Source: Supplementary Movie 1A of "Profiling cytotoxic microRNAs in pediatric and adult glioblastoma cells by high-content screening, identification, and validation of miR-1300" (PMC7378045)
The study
The authors transfect human glioblastoma cells with synthetic mimics of human microRNAs, count nuclei to look for effects on cell number, and then study one microRNA, miR-1300, in more detail in established cell lines and patient-derived glioma stem-like cultures.

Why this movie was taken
To follow living cells over time after transfection with miR-1300 mimic, alongside fixed-cell imaging and flow cytometry. It is a single-panel, label-free phase-contrast film (20x objective); no fluorescent marker is used. The text says Movie 1A shows KNS42 (pediatric glioblastoma) cells transfected with miR-1300, but the label printed in the frames gives the cell name as gbm4, a patient-derived glioma stem-like culture, so the cell type is unsure. The treatment is not printed in the frames, and the time between transfection and the start of filming is not given. The printed clock runs from 0 h to 29 h 40 min over 357 frames, about 5 min apart. Scale bar 10 µm (lower left).

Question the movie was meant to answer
How do individual cells transfected with miR-1300 behave over time, in particular if and when they go through division?

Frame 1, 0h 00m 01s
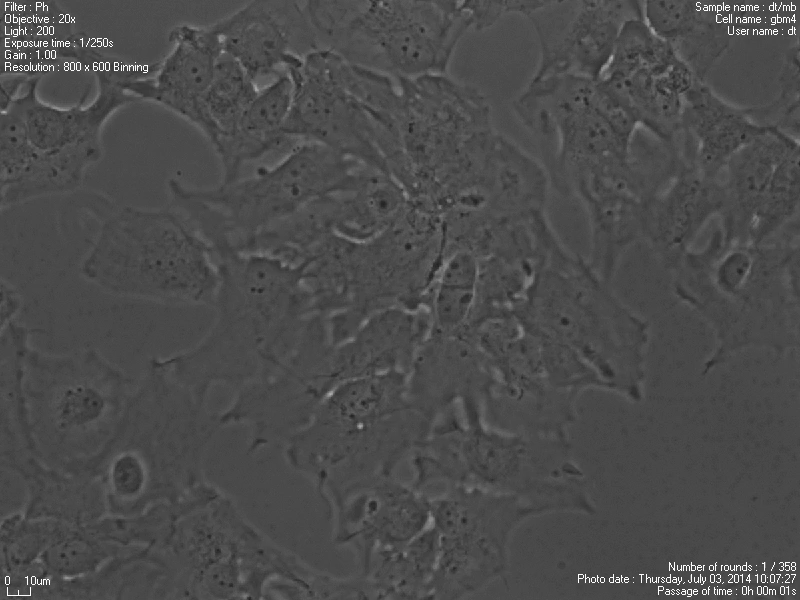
These are human glioblastoma cells growing attached to a dish, either KNS42 or the patient-derived gbm4 line named in the label. Such cells normally crawl on actin-driven lamellae and cycle through growth, DNA replication and division. At mitosis they loosen their adhesions and round up, the spindle separates the chromosomes, and an actomyosin ring pinches the cell in two. The miR-1300 mimic should load into Argonaute and silence messenger RNAs that match its seed. Because existing proteins must first decay, effects usually build over hours to days. The film asks whether each treated cell enters mitosis, and whether it then finishes separating.

Nearly all the cells now look to be in interphase: they lie flat and broadly spread, with thin lamellae and pointed adhesive edges bordering bare substrate, and several nuclei show dark nucleoli. Cells overlap in a crowded central patch, so I cannot assign every nucleus to a cell or say which cells already hold more than one. I see no clear metaphase plate or cleavage furrow. A compact, haloed oval body at the lower left is thicker than its surroundings; it could be a small, partly retracted cell or a cell beginning to round for mitosis, and only later frames can decide.

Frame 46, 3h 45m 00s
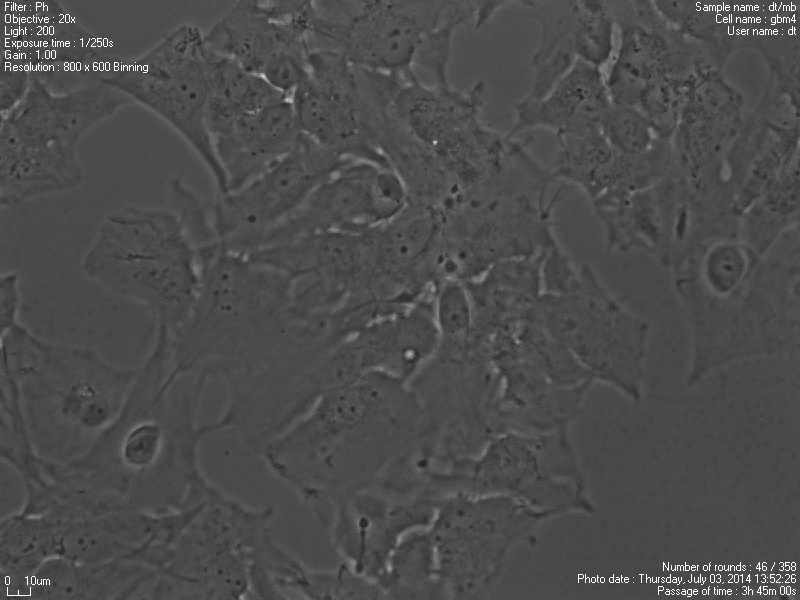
These cells still enter mitosis, align their chromosomes and furrow in two, so the treatment has not blocked any of these steps across the field. At the upper left margin a cell retracts from about 20 min and rounds up by 1h15, leaving a thick beaded tether. Two dark bars separate inside it at 1h35, a furrow forms by 1h45, and both halves bleb heavily before respreading by 2h20. Cortical blebbing also accompanies apoptosis, but here it follows anaphase, when cortical tension is uneven and adhesions re-form.

Two neighbours near the upper edge then divide almost together. The right one carries a plate-like bar from 2h10 to 2h25 and is two haloed bodies by 2h30. The left one shows a similar bar at 2h15 to 2h25, never becomes a full sphere, and furrows by 2h35 with blebs at its far pole. Both pairs flatten by about 3h10 with a border between the daughters. Each cell goes from contraction to furrow in about half an hour, so their spindle checkpoints were satisfied promptly. Abscission cannot be seen.

The haloed oval at the lower left persists within a spread, moving cell, so it is more likely a raised nuclear region than mitotic rounding.

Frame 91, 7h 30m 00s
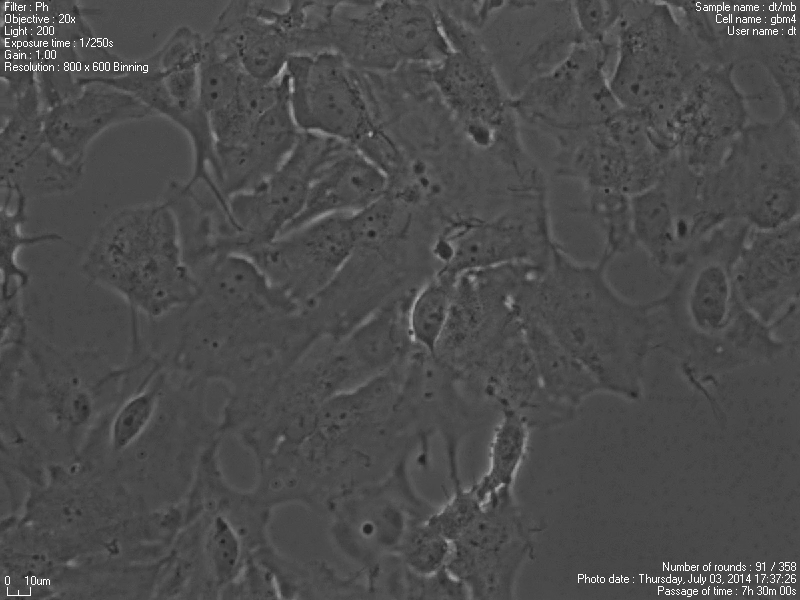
Two more cells divide in two, again without a long delay. At the right margin a cell contracts at 4h05, rounds around a dark plate-like bar by 4h25, and holds two separated bars at 4h35. By 4h45 it is two bodies, one of which settles against an oval interphase nucleus next to it; both flatten by about 6h.

A cell at the lower right edge of the patch follows. It lies flat at 5h35, and by 6h15 it has pulled in, hanging on thin retraction fibres that keep it anchored. By 6h45 it is a haloed sphere around a dark bar, as expected when adhesions disassemble, cortical actomyosin tension rises and chromosomes align. The chromosomes part at 7h00, a furrow cuts the cell by 7h05, and by 7h10 two rounded bodies are joined by a narrow neck with blebs. By 7h30 they are respreading, the upper one elongated with a ruffled margin. About 70 minutes from contraction to furrow argues against a long checkpoint arrest. The neck persists and the lower daughter overlaps a flat neighbour, so abscission is unproven.

The lower left oval becomes spindle-shaped without rounding, supporting interphase.

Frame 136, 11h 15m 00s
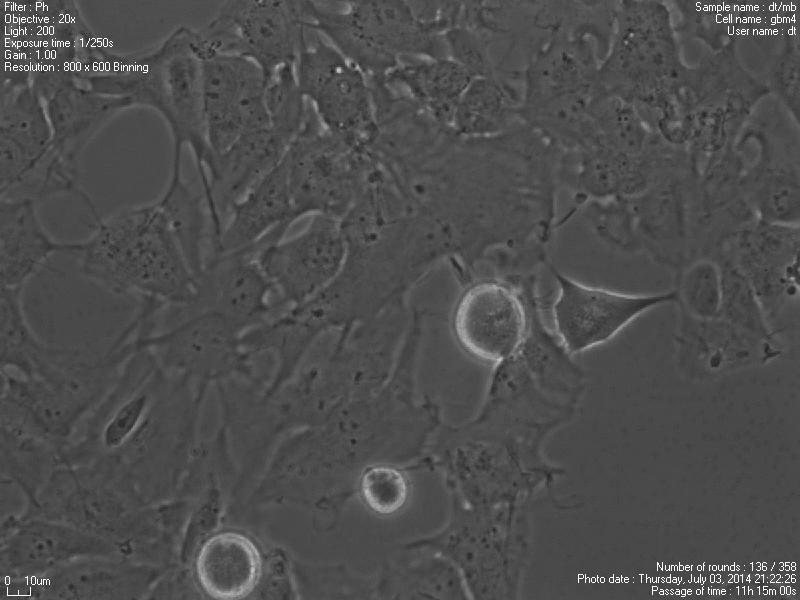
Several cells enter mitosis close together in time, and one of them looks abnormal from the start. A large cell at the edge of the crowded patch still has a clear nuclear outline at 9h20 to 9h45. By 10h00 the outline is gone, the margin is pulling inward, and dark bars run in more than one direction through the cell. The bars stay branched until about 10h35, more like a multi-armed chromosome array on a multipolar spindle than a single plate. By 10h45 to 11h15 the cell is a sphere beside newly bared substrate, as if cortical tension had overtaken adhesion.

A cell at the bottom margin, already rounding at 9h45, stays round through 11h15 with no visible furrow. That is about an hour and a half, longer than the earlier roundings, so its mitosis may be slow, but this is not proof of arrest. A smaller flat cell contracts at 10h55 and is round by 11h00. The large spheres may carry extra DNA, or cell size may simply vary. A neighbour retracts into a tailed triangle at 11h15, perhaps also starting to round.

The daughters of the 7h05 division flatten by 8h45. Flat cells in the centre take in phase-bright vesicles around 9h05 to 9h20, probably macropinosomes.

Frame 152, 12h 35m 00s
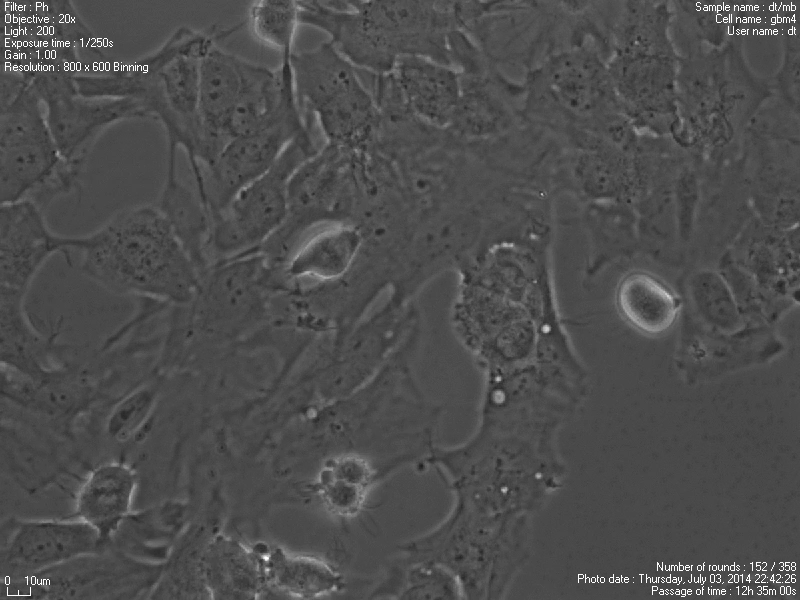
Cells that rounded earlier now leave mitosis, with different outcomes. The large sphere at the patch edge, whose chromosome array looked branched, elongates slightly by 11h30 and is cut into three lobes by 11h35 to 11h40, so its spindle very probably had more than two poles. By 11h55 the lobes have merged into one blebbing, respreading mass. At 12h35 several rounded, nucleus-like outlines lie within what looks like a single outline. The furrows have probably regressed, leaving a multinucleate cell, though a flat neighbour beneath could supply a nucleus, and phase contrast cannot show membrane continuity.

The small sphere furrows into two by 11h55, with blebs at its poles; the daughters still touch. The bottom cell stays round until 12h10, over two hours, then furrows at 12h15. By 12h25 two bodies lie apart with blebby material between them, and both are respreading by 12h35: a delayed mitosis that still reached cytokinesis. Abscission is unproven in both.

The triangular neighbour rounds by 11h40 and remains round, supporting mitotic entry. A cell cut off by the top margin holds a plate-like bar from 12h15, and one at lower left has one by 12h35, so both are in mitosis.

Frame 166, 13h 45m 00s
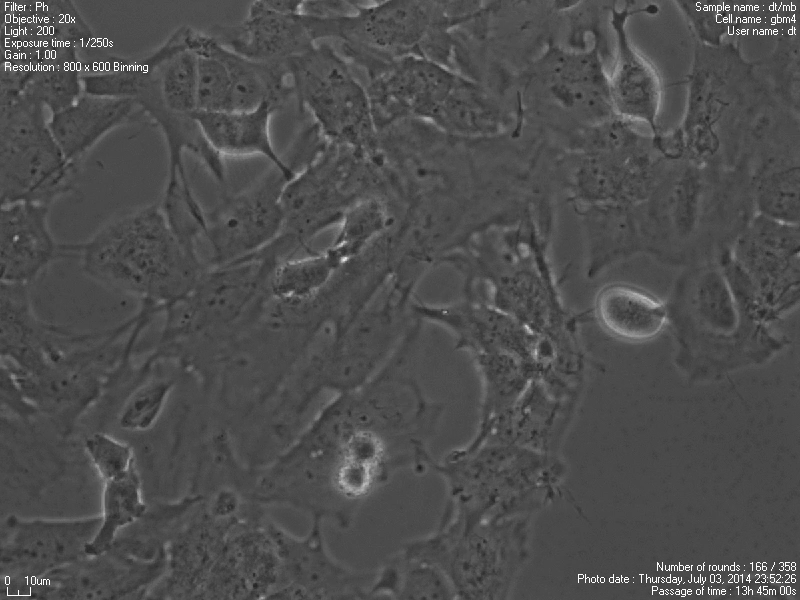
The treated cells can still build bipolar spindles and furrow. The lower left cell, now confirmed as mitotic, holds a dark bar, probably its metaphase plate, until about 13h15. By 13h20 it lengthens and blebs at its poles; by 13h25 a furrow leaves two bodies joined by a narrow neck, and by 13h45 they are respreading. The central cell also shows a plate-like bar, separates two dark masses by 13h15, elongates with polar blebbing, and becomes two flattening bodies linked by a thin strand. The top-margin cell, which carried a plate, pinches by 12h45; one blebbing daughter respreads within view by 13h05, while the other lies beyond the frame. Abscission is unproven in all three.

The former triangular neighbour remains haloed without a furrow for about two hours, consistent with a spindle-checkpoint delay. The small pair also stays round and blebbing nearly two hours after furrowing, perhaps from poor re-adhesion or early death.

The lobed cell flattens, hiding its nuclei. Two upper cells retract by 13h35, possibly entering mitosis; the left one has a faint bar across it by 13h45.

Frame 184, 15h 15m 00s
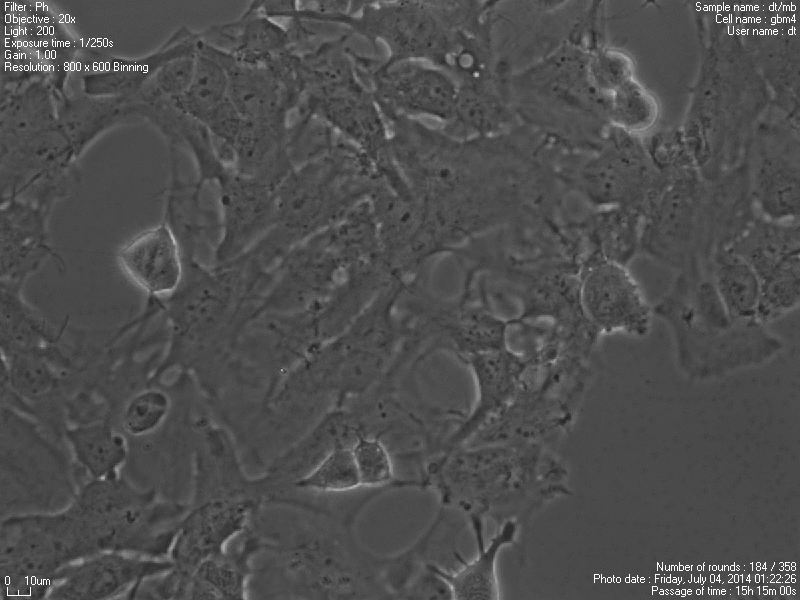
Cytokinesis now appears to fail in a second cell, this time after a bipolar furrow. The former triangular neighbour stays round until 14h15, over two and a half hours, then lengthens. From 14h20 to 14h30 a furrow splits it into two bodies, each with a dark mass, so its spindle checkpoint was probably satisfied in the end. The halves press together by 14h45, and from about 15h00 a single respreading outline with a blebby margin replaces them. The ring probably closed without a stable midbody, and the furrow regressed to leave a binucleate cell. One daughter sliding over the other could look similar, and I cannot count nuclei.

Other cells segregate without trouble. The retracted upper left cell never becomes a sphere, yet it holds a plate-like bar until 14h15 and two separated bars at 14h20 to 14h25. It furrows with heavy polar blebbing by 14h35 and respreads by 15h00, so mitosis here does not require full rounding. The upper right cell is a sphere by 13h55 and furrows at 15h15, after about 80 minutes.

The small pair flattens along a straight shared border, making my earlier suggestion of early death less likely. A cell beside the left-hand gap contracts after 14h45, with a bar visible by 15h15.

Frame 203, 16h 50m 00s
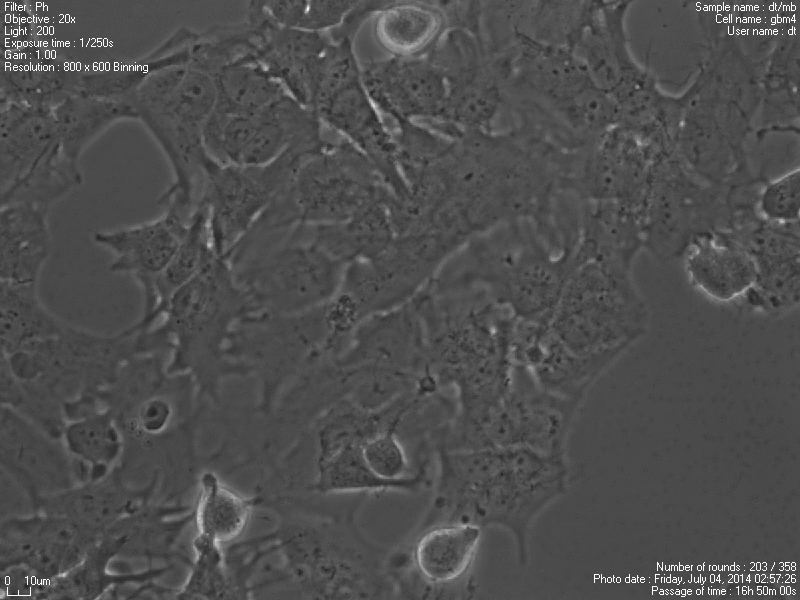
Bipolar division still works in at least some of these cells. The cell beside the left-hand gap, suspected at 15h15 of entering mitosis, rounds fully and carries a bar that is probably its metaphase plate through 15h40. By 15h55 two bodies are joined by a narrow neck, and both respread over the next 50 minutes. It takes little more than an hour from contraction to furrow, so its spindle checkpoint was satisfied without a long delay; abscission remains unproven. The upper right cell that furrowed at 15h15 is two distinct bodies by 15h20, and these flatten side by side by 16h00.

Other cells now round. The bottom-margin cell becomes a haloed teardrop, and one at lower left retracts onto thick tethers, probably both entering mitosis. A large rounded cell occupies the top margin from about 16h00. At the right edge, a lamella withdraws after 16h35 into a blebby rounded body, perhaps mitotic, perhaps dying.

The small pair becomes unequal: one daughter spreads while the other contracts into an oval, reopening the possibility of poor adhesion or early death.

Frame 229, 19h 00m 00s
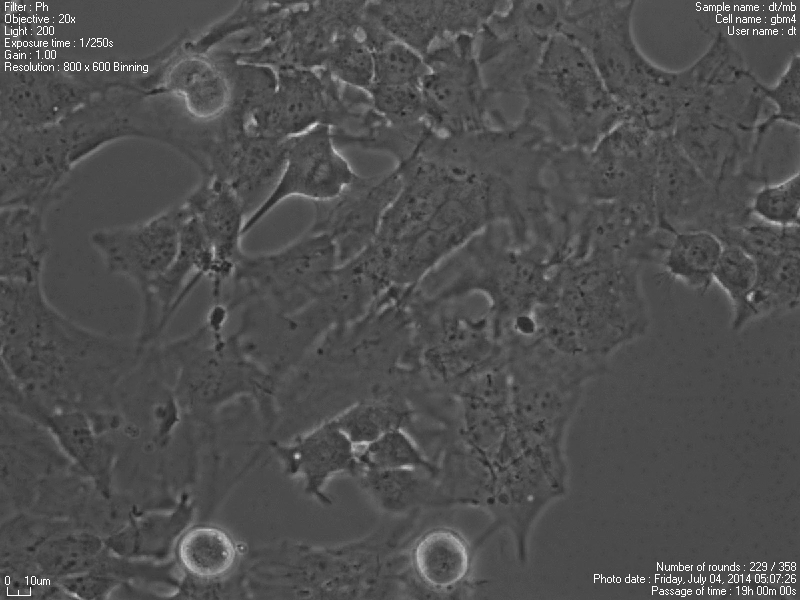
Mitosis is frequent in this interval: most dividing cells segregate their chromosomes promptly, while two near the bottom appear delayed. One of these is spherical by 17h35 and the other by 17h55, and neither shows a furrow by 19h00, so unsatisfied spindle checkpoints are probably holding them before anaphase.

The sphere at the top margin furrows by 17h25 and its halves flatten by 17h45. The right-edge cell rounds by 17h00, leaves the rounded state at 17h45 as two blebbing bodies, and these settle side by side, favouring division over my earlier suggestion of death. A cell below the top margin contracts at 17h30 around a plate-like bar and is two bodies by 18h15. Beside the left-hand gap another cell shows a bar at 17h40, furrows at 18h10 and respreads; a dark, beaded strand marks the cleavage site, perhaps a stretched bridge. Next to the small pair, a large neighbour that never fully rounds separates two dark chromosome masses by 18h30 and forms two bodies by 18h40, giving a group of four.

An upper left cell, round with a bar at 18h45 to 18h50, separates its chromosomes at 18h55 and is indenting at 19h00. Abscission is not visible in any of them.

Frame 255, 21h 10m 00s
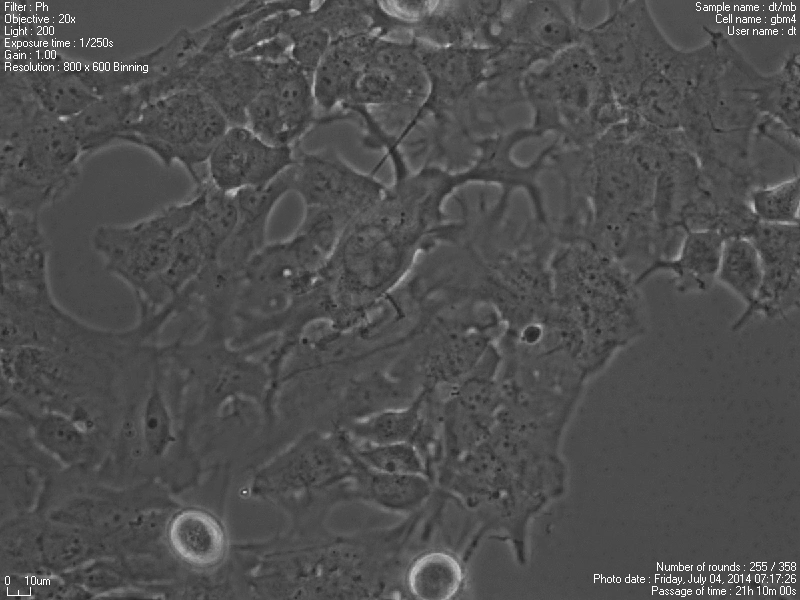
A cell that had divided cleanly now appears to lose its furrow. The upper left cell is cut from one side at 19h05 and becomes two bodies by 19h15, each with nucleoli by about 19h45. They stay pressed together with a bright border until 20h35. By 20h55 the border has gone and one large outline encloses both sets of nucleoli. Late furrow regression, leaving a binucleate cell, fits best, though one daughter overlapping the other could look similar.

The tailed cell beside the left-hand gap carries a plate-like bar at 19h20, separates two dark masses at 19h35 and is two bodies by 19h40. These respread by 20h50, so it divided without fully rounding.

The bottom pair stay spherical or slightly oval, without furrows, more than three hours after rounding. A dark bar, probably a chromosome plate, crosses the right one at 19h15 to 19h45, which supports a hold before anaphase rather than simple detachment.

In the central patch, nucleus-like outlines press together and one large compound outline occupies the area from about 20h15, perhaps a multinucleate cell or overlapping neighbours. The strand left by the 18h10 division persists until about 20h20, then flattens away; it could be bridge or retraction membrane.

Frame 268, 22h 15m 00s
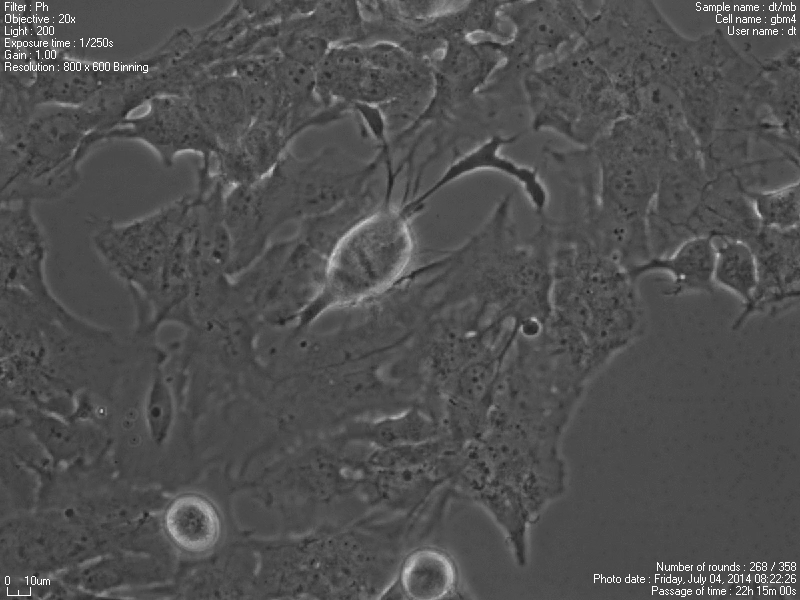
The central compound outline most likely belonged to one multinucleate or polyploid cell, which now enters mitosis. Its nuclear outline fades between 21h10 and 21h30, as expected at nuclear envelope breakdown. The cell then contracts into a large ovoid held by thick tethers. By 21h55 it carries dark bars, and by 22h15 these look irregular and possibly branched, perhaps a large or multipolar chromosome array. This weakens my earlier alternative of overlapping neighbours. If a failed division made this cell, it has not stopped cycling, but I cannot trace its origin.

Beside the left-hand gap, a smaller cell aligns a plate-like bar by 21h20 to 21h30, furrows into two bodies by 21h40 and respreads by 22h15. Its quick anaphase shows the checkpoint can still be satisfied promptly; abscission is unproven because the daughters stay in contact.

The bottom pair remain round without furrows, now more than four hours, further supporting a prolonged mitotic hold.

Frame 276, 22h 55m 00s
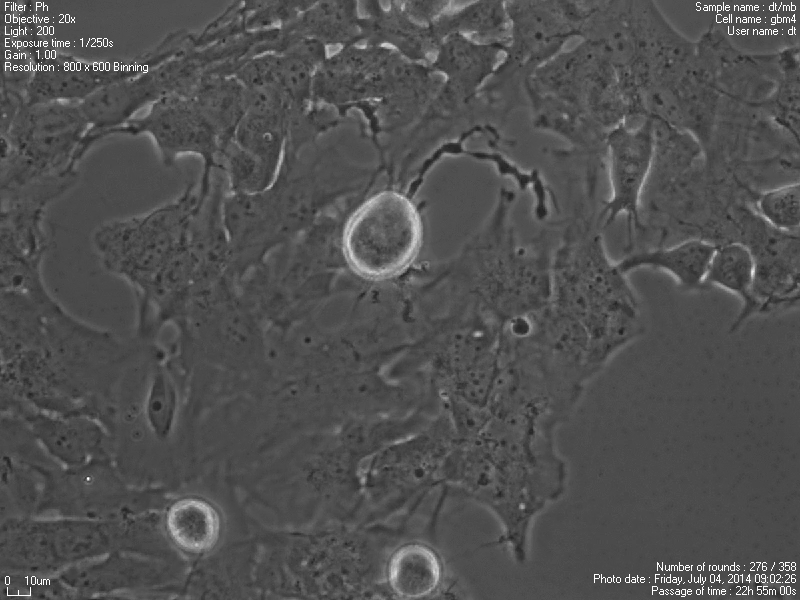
The large central cell finishes rounding for mitosis but has not entered anaphase. Its lower-left tether draws in between 22h20 and 22h30, and by 22h50 the cell is a haloed, slightly egg-shaped sphere. Cortical actomyosin is probably pulling the cell in as its adhesions let go. The long upper tether thins, branches and beads, as membrane tubes can when their internal actin support weakens, and small remnants stay below the cell. The dark bars lose definition from 22h30. With no furrow or elongation, chromosomes that are unaligned or out of focus are likelier than segregated ones. At about 1.6 times the width of the bottom spheres, the cell holds perhaps four times their volume if all are roughly spherical, which supports polyploidy without proving it.

The bottom pair stay round and unfurrowed, now for five hours or more, extending their probable checkpoint hold.

Above the right-hand gap, a flat cell narrows by 22h50 and leaves retraction fibres. Its nuclear outline is not visible at 22h50 to 22h55, so it is more probably entering mitosis than simply pulling in while migrating.

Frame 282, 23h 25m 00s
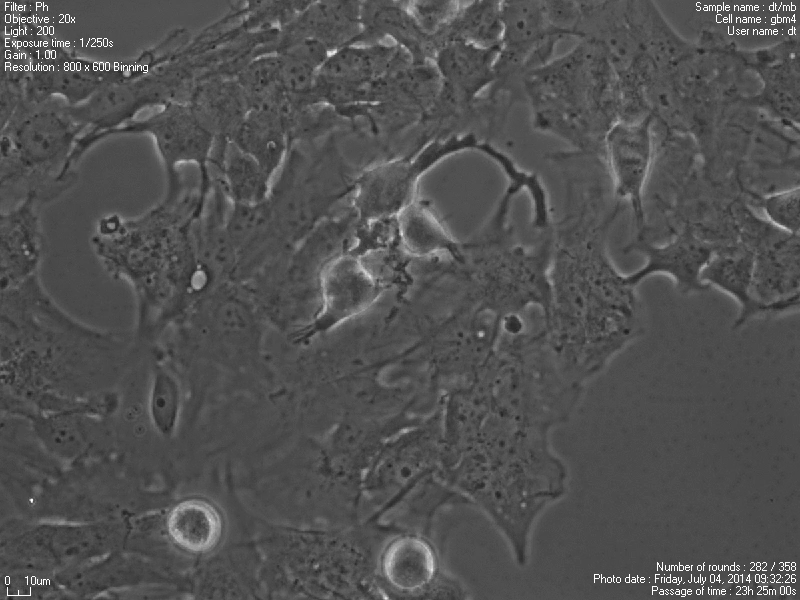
The large central cell divides three ways, so its spindle very probably had three poles. Its outline becomes angular around short dark bars at 23h10, and by 23h15 furrows have cut it into three lobes. By 23h20 three rounded bodies meet at a narrow hub. Extra centrosomes, perhaps kept after an earlier failed division, would place several furrow-inducing midzones in one cortex and share out the chromosomes unequally. Furrowing comes about 1h40 to 2h after the nuclear outline faded, so the checkpoint delayed this cell only modestly, if at all.

By 23h25 the bodies are respreading, the upper one along the old tether and the lower one onto its retraction fibres. Dark, blebby cytoplasm still lies between them, so abscission is unproven and the furrows could regress, as probably happened at 12h.

The narrowed cell above the right-hand gap is also in mitosis, although it has not rounded. A plate-like bar crosses it from 23h05, and by 23h25 two parallel bars have begun to part: a bipolar anaphase beside the three-way one.

The bottom pair remain round and unfurrowed. Beside the left-hand gap, a flat cell's tip contracts into a small ring-like ruffle.

